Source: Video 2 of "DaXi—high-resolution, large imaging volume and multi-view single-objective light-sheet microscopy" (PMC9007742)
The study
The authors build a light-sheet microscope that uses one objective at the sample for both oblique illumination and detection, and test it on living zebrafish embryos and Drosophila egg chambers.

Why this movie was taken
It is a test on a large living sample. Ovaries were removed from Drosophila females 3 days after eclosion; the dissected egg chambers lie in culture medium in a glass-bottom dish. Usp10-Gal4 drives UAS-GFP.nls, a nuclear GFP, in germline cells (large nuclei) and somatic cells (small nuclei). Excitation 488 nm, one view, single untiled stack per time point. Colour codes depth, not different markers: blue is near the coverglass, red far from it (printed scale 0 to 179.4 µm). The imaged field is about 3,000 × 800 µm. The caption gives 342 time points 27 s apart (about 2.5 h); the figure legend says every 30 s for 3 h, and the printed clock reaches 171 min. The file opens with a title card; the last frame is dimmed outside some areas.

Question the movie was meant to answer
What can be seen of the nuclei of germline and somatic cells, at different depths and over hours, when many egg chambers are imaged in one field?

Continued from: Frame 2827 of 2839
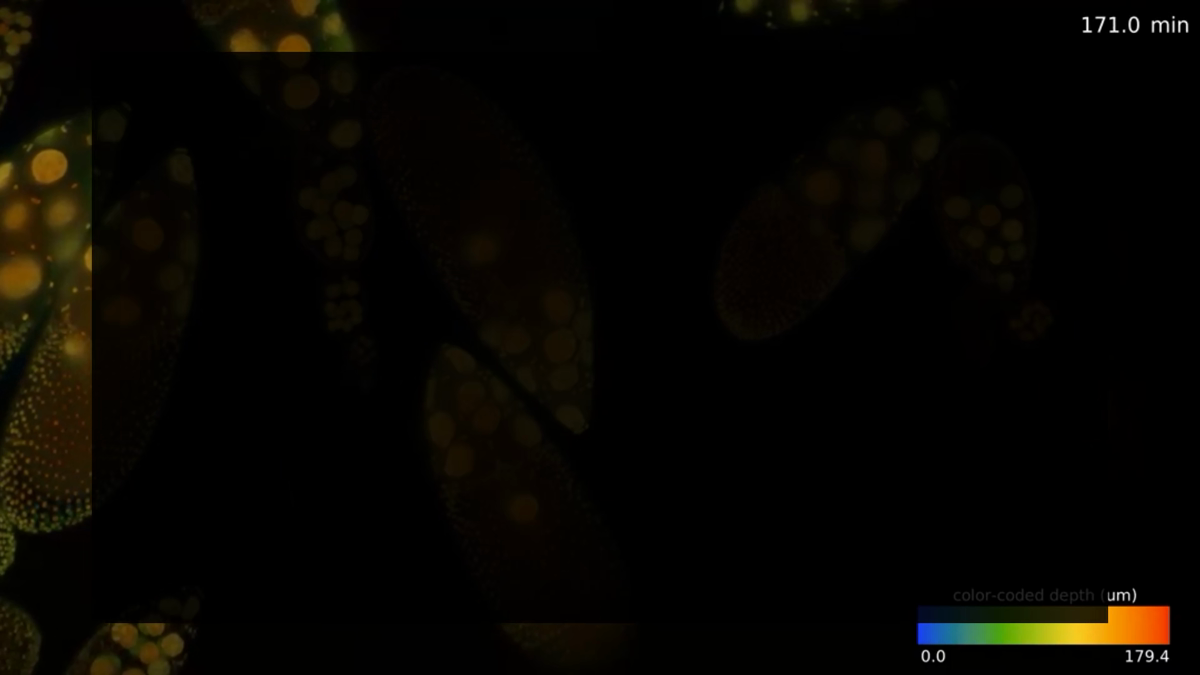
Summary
Each ovariole strings together egg chambers of increasing age. In each, polyploid nurse cells supply one oocyte within a follicle-cell epithelium. Over 171 min on the printed clock, two things happened at very different speeds. Slowly, the most advanced chambers progressed. In the right-hand large pair, nurse-cell compartments shortened by about a tenth in 27 min and by over a quarter by about 125 min. Oocytes lengthened, and follicle nuclei over them spread from about 12–13 to 15–16 µm apart. Then nothing measurable changed until 171 min, while a less advanced chamber kept its proportions and 10 µm follicle spacing as far as it was followed. Quickly, ovarioles were moved back and forth. One stage-10-like chamber slid 40–80 µm near 50–58 min, then tilted to about 30° and back nine times between 78 and 111 min, together with an adjacent small chamber. The right-hand chain drew in and extended about every 2 min from about 112 to 169 min. Nuclei mostly moved as fixed patterns, as expected if muscle sheaths moved whole chambers; the sheath is unlabelled, so this is inferred. Nurse-cell nuclei stayed distinct, and no rapid dumping or centripetal closure was seen.

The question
The movie answers it partly. It clearly shows that large nurse-cell nuclei, scattered nuclei over nurse cells (probably stretch cells), and dense follicle nuclei over oocytes can be distinguished across many chambers at once (frames 1165, 1717, 2035). Probable oocyte nuclei are also visible. Depth coding shows chains tipping toward and away from the coverglass (frames 1873–2239). Once zoom and pan are allowed for, single nurse-cell nuclei in still chambers can be followed for long stretches, and the spread of follicle nuclei reports oocyte growth (frames 781, 1939). It does not establish volumes, because cell boundaries are unlabelled, deep nuclei blur and the view pans away from the pair between about 60 and 115 min. Half-minute volumes hide fast contractions. The title and fade frames (1, 2827) add no biological change.

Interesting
First, ovarioles move in repeated bursts, some every 2–5 min (frames 1717, 1789, 2239–2815). In other work, isolated ovarioles contract about three times a minute, each with its own burst pattern, using circular fibres only (PMC1526757). The slow cycles may therefore be bursts, or an aliased faster beat. I am confident of recurrent movement, but unsure of its true rhythm. Image a muscle calcium reporter at several volumes per second, then isolate ovarioles or remove sheaths.

Second, the larger chamber in the right-hand chain tapers and rounds up again as younger chambers extend (frames 1165, 1939, 1987). Its stalk may transmit stress into an elastic follicle. I am moderately confident, since tilt could mimic some deformation. Label membranes and basement membrane, measure strain in three dimensions, and cut the stalk by laser.

Third, the large pair's nurse cells shrink and its oocytes grow early, then stop (frames 781, 1009, 1939–2815). This could be slow transfer that stalled, oocyte swelling in medium, or a normal pause. In other cultures, late-stage oocytes gained most of their share of the chamber over the first 1–7 h (PMC10931788). I am confident of the change and its halt, but not of the cause. Follow membrane and actin reporters for longer, in media of different osmolarity and with or without insulin, measuring nurse-cell and oocyte volumes.

